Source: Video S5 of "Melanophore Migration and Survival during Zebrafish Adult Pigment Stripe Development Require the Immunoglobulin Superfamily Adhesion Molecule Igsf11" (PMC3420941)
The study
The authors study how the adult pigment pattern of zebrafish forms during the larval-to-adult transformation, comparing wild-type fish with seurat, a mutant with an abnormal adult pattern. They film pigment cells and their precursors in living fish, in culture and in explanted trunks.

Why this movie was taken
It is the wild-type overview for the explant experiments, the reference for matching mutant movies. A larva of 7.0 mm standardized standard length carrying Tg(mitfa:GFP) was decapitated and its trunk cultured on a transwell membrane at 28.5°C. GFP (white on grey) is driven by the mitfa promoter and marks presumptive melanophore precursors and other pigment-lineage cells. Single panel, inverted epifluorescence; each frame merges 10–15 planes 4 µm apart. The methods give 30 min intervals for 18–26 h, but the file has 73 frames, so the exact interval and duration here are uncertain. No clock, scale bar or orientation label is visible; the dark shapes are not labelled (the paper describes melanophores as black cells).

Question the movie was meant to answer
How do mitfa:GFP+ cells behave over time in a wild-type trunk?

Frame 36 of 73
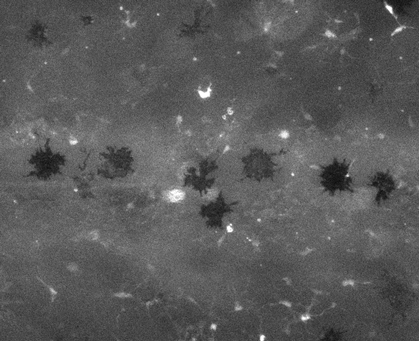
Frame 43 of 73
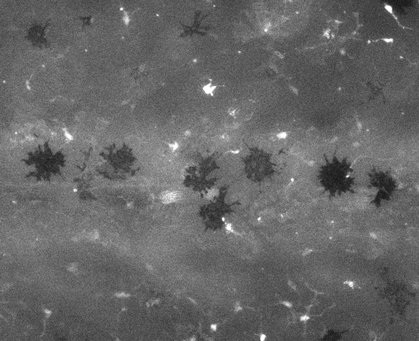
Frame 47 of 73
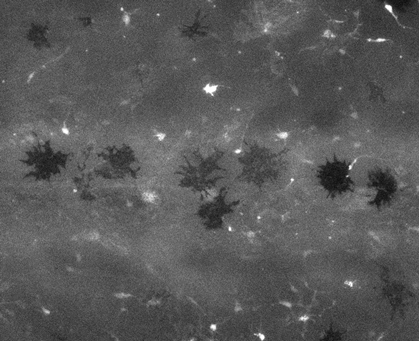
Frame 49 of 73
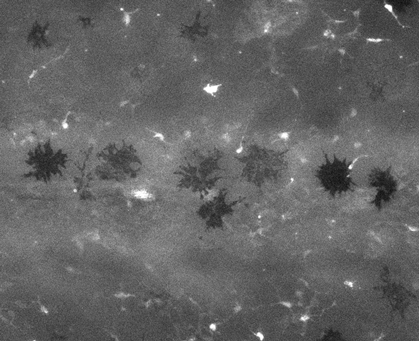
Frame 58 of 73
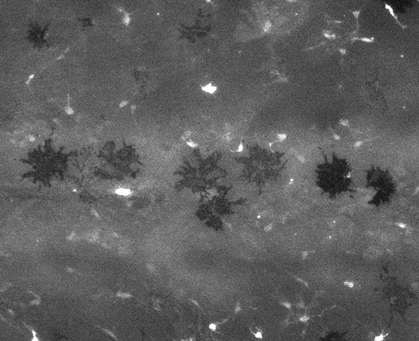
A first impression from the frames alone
The place and path of a lost precursor are occupied again by a GFP+ cell. Seen: a mitfa:GFP+ cell sits at this melanophore's edge with a process running obliquely away. It beads and shrinks around frames 43-48 and has almost gone by frame 49. A faint line stays on the same path around frames 52-54. A process is visible again at frames 62-66, and by frames 68-73 a bright elongated body lies there in nearly the same orientation. Inference: a neighbouring precursor may take over a vacated site, using a persistent guide such as a nerve, matrix track or melanophore contact. Alternatively, the first cell shed material and recovered, or a cell moved in from another depth. Homeostatic replacement after loss would be an informative wild-type baseline for seurat, but the movie shows one case only.

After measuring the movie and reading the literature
Lost pigment precursor's spot brightens again in place
A fluorescent pigment-cell precursor beside a black cell breaks up and vanishes, and a faint streak at that spot then slowly brightens where it lies; in this one case no neighbouring cell is seen to move in.

Tests that would decide the cause cannot be run here: the planes are merged, and no nerve, macrophage or death marker was filmed. One test came out against my first version. With a fair comparison, the faint streak at frames 49-51 is only at about the 94th-95th percentile, so the site cannot be called continuously occupied.

In young fish, precursors of adult pigment cells leave nerves and reach the skin. Here one GFP+ precursor beside a black melanophore is lost, and the same place is later bright. The first reader proposed that a neighbour takes over the vacated place along a guide.

Loss and return are real at this one site. Signal falls from 96 at frame 41 to 0.3 at 49 and reaches 49 at frame 73, without a matching change in a static dot. The loss is more complex than described: the oblique process joins two bodies, and the outer one beads and goes first. A third cell contacts the inner one, which swells and streams away, and a diffuse patch moves off. This resembles the fragmentation and presumed macrophage clearance in the source paper; the phagocyte is inferred.

The return happens in place. A streak is visible by eye from frame 49, keeps an angle of 34-43 degrees and shifts about 3 px. The kymograph shows no cell arriving. But the path itself faded at frames 47-48 and later regained some contrast, so a persistent guide is not shown.

Brightening in place is common: 12 of 41 end-bright signals in this movie and 13 of 71 in the mutant rose after frame 49. Another cell along this direction began to rise before the loss was complete. Disappeared signals are followed by late brightness in 3 of 35 wild-type places, against 5.5% nearby, and 1 of 24 mutant places, against 2.8%. These slight excesses are too few to show preferential refilling or to exclude it. In S8 a mass drops from 314 to 91 and leaves a residue that does not recover, so the full sequence repeats in 0 of 3 other movies.

I favour another GFP+ cell brightening or surfacing in place (about 60%), then a recovering remnant (27%); migration into the site is about 7%. Budi et al. (PMC3098192) describe nerve-associated precursors, emergence along myosepta and fragmentation in the same kind of explant. What is left is one coincidence of place after a loss, with no demonstrated cause and low interest.

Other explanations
(a) A remnant of the original cell survives and recovers: about 27%. For: same place and axis; S8 shows a residue after sudden loss. Against: flux reaches 0.3 after beading; the S8 residue does not recover.
(b) A neighbour migrates into the vacated site, the first reader's proposal: about 7%. Against: no arrival in the kymograph; among disappeared stationary signals 3 of 35 sites in S5 (nearby control 5.5%) and 1 of 24 in S7 (2.8%) are bright at the end. Both rates are slightly above control, but numbers are tiny and deaths are mixed with departures, so enrichment is neither shown nor excluded.
(c) Debris or a phagocyte, or an autofluorescent xanthophore (Fig. S3), rather than a precursor: about 3%. The elongated form fits poorly.
(d) Focus or gain artefact alone: about 3%. Against: normalised, static dot does not rise; a local depth change is part of the main explanation.

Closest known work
Nearest: PMC3098192 (opened, passages read). Same: explanted Tg(mitfa::GFP) trunks; precursors on nerves, moving along and leaving them; emergence along vertical myosepta; death by fragmentation (Fig. 7E, caption only); compensatory responses in mutants as populations. Left as new: only that one lost cell's place became GFP+ again within the same movie, with no demonstrated cause.
PMC3420941 (source, opened): death and clearance; no return at the site.
PMC10139689 (opened, passages): progenitors regenerate melanocytes after injury; not a single site.
PMC4853480 (search opening only): homotypic competition and tiling of pigment cells.
PMC3098193 (search opening only): commentary on nerve origin.

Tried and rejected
Drift, saturation and gain as causes: rejected. My line-filter null of a check: withdrawn, replaced by equal-window nulls, which weaken the claim. A continuously persistent guide line: not supported, path contrast fell at 47-48. First loss detector: picked up many migrating cells and its S7 list was truncated; replaced by a check, which still mixes migration with death. Literature for neighbour replacement in other glia: nothing direct.

